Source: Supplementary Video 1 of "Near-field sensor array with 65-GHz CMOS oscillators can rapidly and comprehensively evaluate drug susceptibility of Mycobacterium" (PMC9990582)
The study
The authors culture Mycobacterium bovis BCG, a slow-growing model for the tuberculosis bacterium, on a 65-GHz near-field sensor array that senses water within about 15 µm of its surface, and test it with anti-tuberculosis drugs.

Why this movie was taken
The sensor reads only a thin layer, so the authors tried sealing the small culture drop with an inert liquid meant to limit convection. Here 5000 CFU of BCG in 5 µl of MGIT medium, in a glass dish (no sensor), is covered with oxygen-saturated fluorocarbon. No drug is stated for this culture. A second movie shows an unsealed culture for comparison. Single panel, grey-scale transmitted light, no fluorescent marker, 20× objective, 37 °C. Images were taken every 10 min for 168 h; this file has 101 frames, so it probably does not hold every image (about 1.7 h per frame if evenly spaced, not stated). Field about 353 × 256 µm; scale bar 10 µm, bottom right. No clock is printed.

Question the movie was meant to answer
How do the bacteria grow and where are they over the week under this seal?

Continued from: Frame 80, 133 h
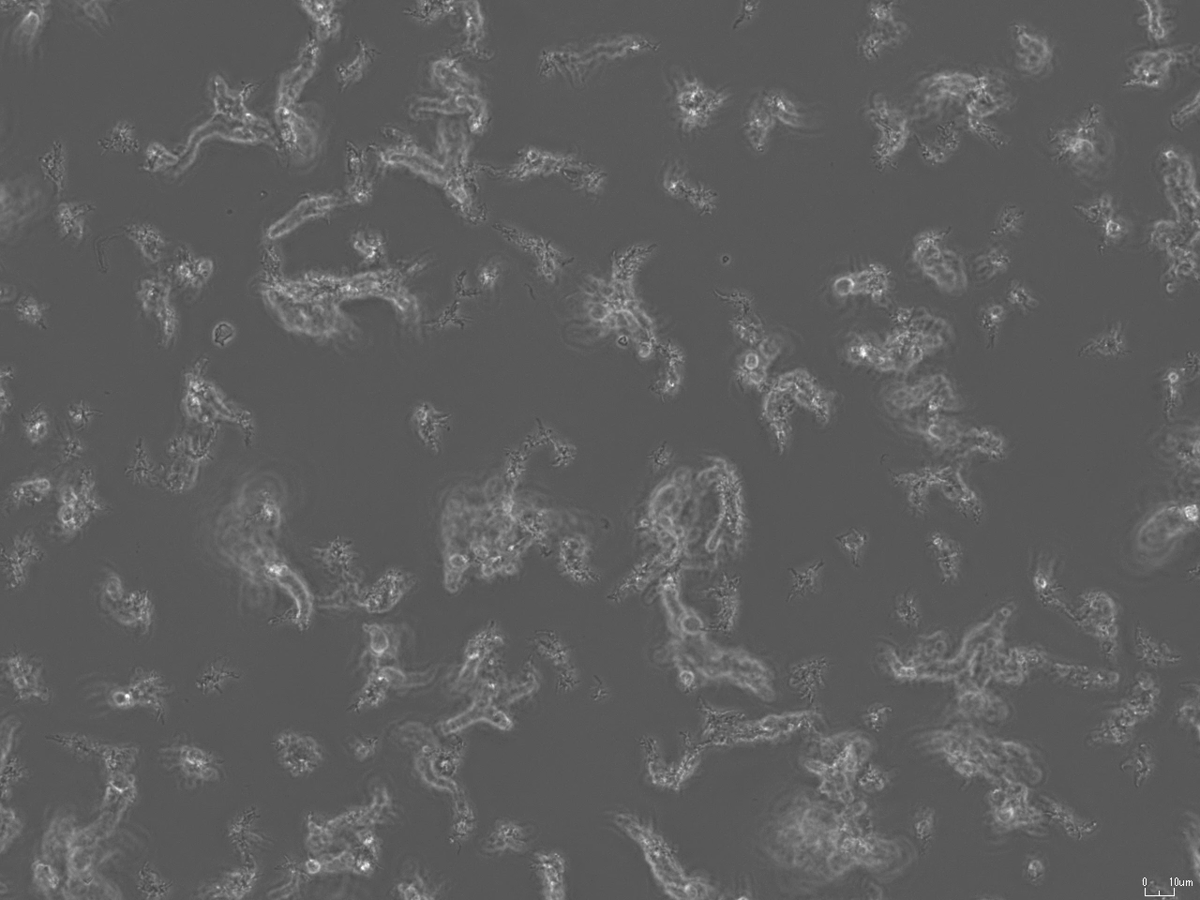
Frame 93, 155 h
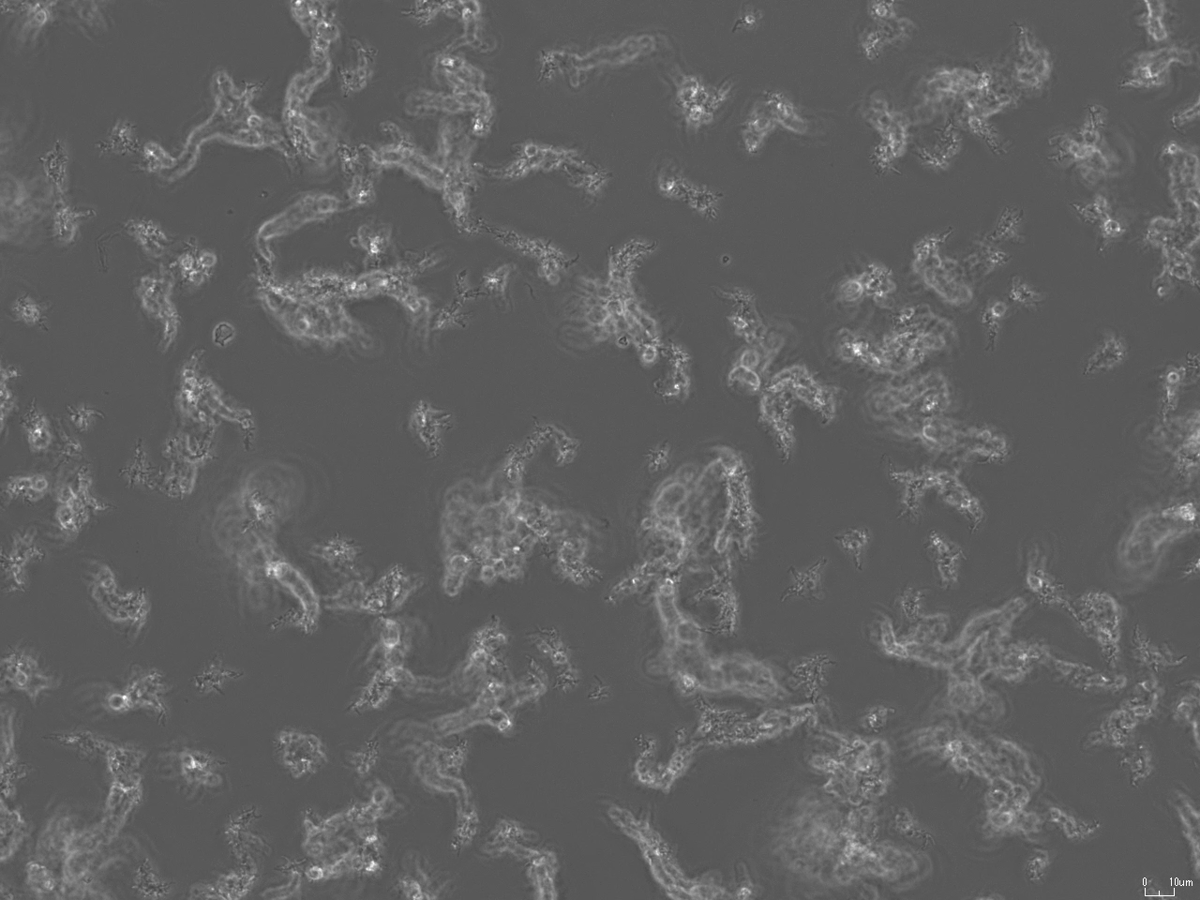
The bacteria are still growing, now mainly by extending cords, enlarging rosettes and closing the gaps between colonies, while abrupt toppling almost stops after about 139 h. The hazy band beneath the oval keeps its base fixed while its free end advances about 4 µm and reaches the neighbouring rosette. Such slow, one-ended extension fits elongation and division within an adherent cord better than drift, although flattening could contribute. Below and to the left of the central mass, two branching colonies join through a bridge by 144 h, and two others near the bottom edge form an arch by 155 h. These waxy contacts may also brace loosely anchored colonies against rolling.

Some growth still leaves the focal plane: part of the band near the top edge becomes smoother and haloed, probably by lifting. The hazy patch at the left edge stays put, favouring a raised colony over a drifting one. Small isolated rosettes keep their places and typically cover about 30% more ground after these 22 h, whereas the round body beside the large looped band does not enlarge, as expected of a droplet or debris. The medium between colonies shows no obvious build-up of free cells, so most offspring remain attached. Visible area cannot settle whether division is slowing.

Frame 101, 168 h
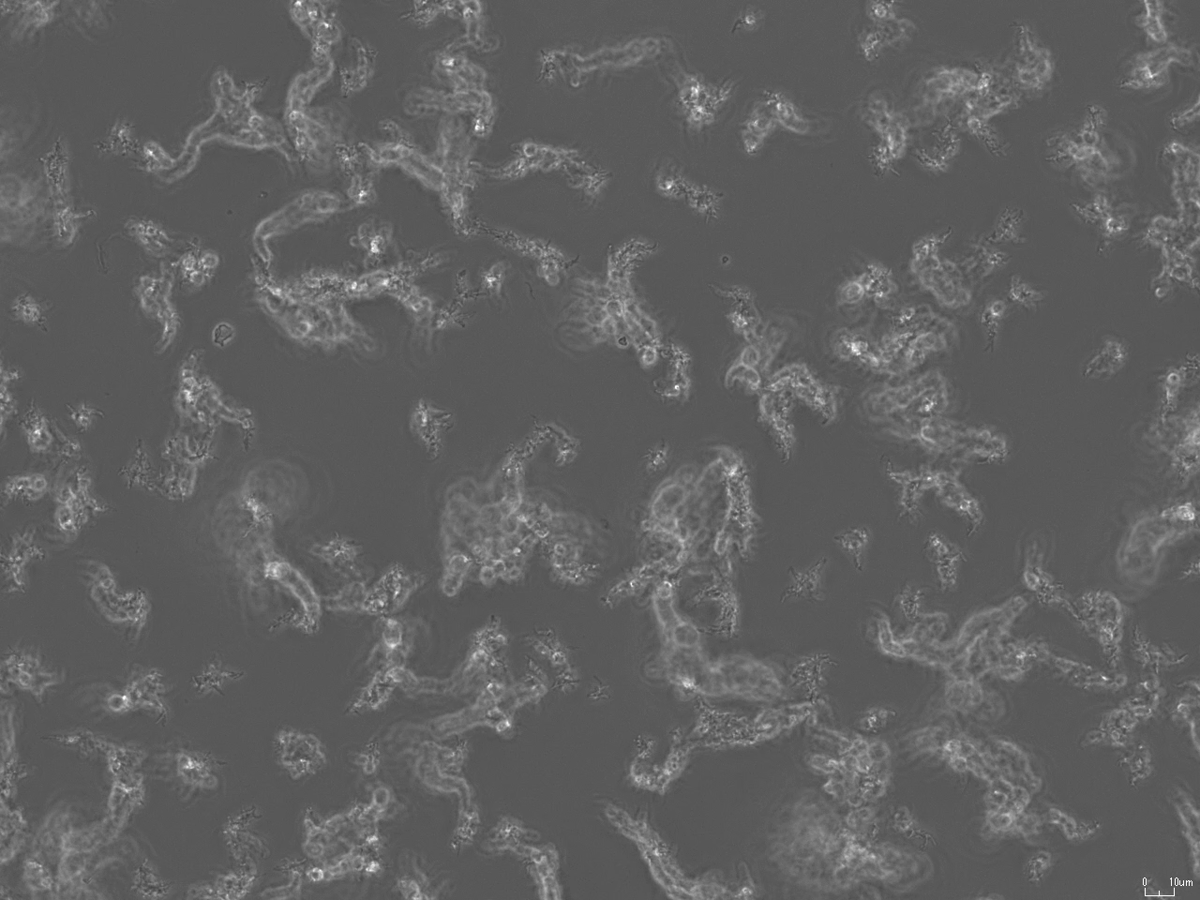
The colonies barely change over these last 13 hours: the cords, arches and bridges keep their outlines, with no toppling or rolling like that seen earlier. At most, two small colonies near the left edge close the gap between them. The central masses and the long band below them hold their shape and position, probably braced by waxy contacts across the network.

Outward growth has slowed sharply. The ground covered by the colonies rises only about 4%, compared with about 10% in the 13 h before, and small isolated rosettes also enlarge by only about 4%. At a 21-h doubling time cell number would rise about 1.5-fold, and a colony growing equally in all directions would cover about a third more ground. Division has therefore probably slowed, perhaps as nutrients or oxygen run low inside dense colonies. It is not proof, because hazy colonies could be adding cells upward or filling their interiors, and nothing here reports oxygen, nutrients or division.

Over the week, then, BCG grew under the seal as attached, increasingly three-dimensional colonies and cords. They stayed local, but whether their upper parts remain within 15 µm of the glass is unknown.

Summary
BCG cells elongate at their poles, and their waxy envelopes keep daughters together, so scattered rods become attached colonies. At 0 h the field holds sparse rods and small clumps. During the first 7 h most are still arriving or shifting; from about 17 h roughly nine in ten hold their places from one frame to the next. By 22-24 h rods are longer and V-shaped pairs are common, which fits snapping division. From 24 to 67 h the pairs become rosettes, the larger clumps become dense masses, and two bands join and fold into an arch. By 89 h many colonies are bands that resemble cords, bending and joining as they lengthen. By 133 h they form a patchy network, with several hazy parts probably lying outside the focal plane. Abrupt opening, tipping and short shifts are common until about 100 h, become rare, and have almost stopped by about 140 h, as colonies enlarge and link. The covered area doubles in about 30 h until 89 h, then in 50-90 h, and rises only about 4% from 155 to 168 h. Growth has probably slowed, though the network may be adding cells out of focus.

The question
The movie answers this partly. Growth under the seal is clear: the rods and pairs of 24 h are dense colonies and cords at 89 h and linked masses at 133 and 168 h. Lateral position is also clear after the first day. Most rosettes stay put, only occasional colonies shift by about 10 µm, and the open medium stays largely free of single cells. Height is not answered. Hazy regions from about 67 h onward suggest that some cells rise, but a single focal plane cannot show whether they remain within 15 µm of the glass.

The unsealed movie behaves differently. There one twisted, cord-like mass grows to about 100 µm long, swings repeatedly and travels about 95 µm within 5 h near 145-150 h, another jumps about 30 µm, and colonies still change position abruptly in the last day, when the sealed ones are still. This fits the aim of the seal, to limit flow. It is one field each, however, with different seeding and lighting, and neither movie measures flow, so the cause is supported rather than proved.

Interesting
Growth is uneven. Some founders make broad masses, and the isolated rosettes that can be followed from 89 to 168 h all enlarge, but a few short rods hardly lengthen for days. They could be dormant, damaged or dead. I am fairly sure of the difference but not its cause; tracking lineages with a viability or growth reporter, then adding fresh medium, would test it.

Colonies bend, topple and partly lift, and one band breaks, leaving its tip behind. Growth of adherent cells may build up stress that buckles cords away from the glass, which would also move biomass relative to the sensor. The abrupt movements are clear, but their mechanism is only probable; the arch folded within 2 h, which is more like hinging than slow buckling. Confocal stacks of fluorescent BCG, with altered adhesion or detergent, would test it.

Small, bright-rimmed round spots appear within many colonies and at cord ends, and seem more common at 133 and 168 h than at 89 h. They could be cord ends seen upright, compact knots, or lipid or fluorocarbon droplets. At least one such ring disappeared as its clump opened into a flat band at 57-59 h, which favours an upright cord end there. I am unsure about the rest, since focus affects them; focal stacks with a lipid dye would separate these.

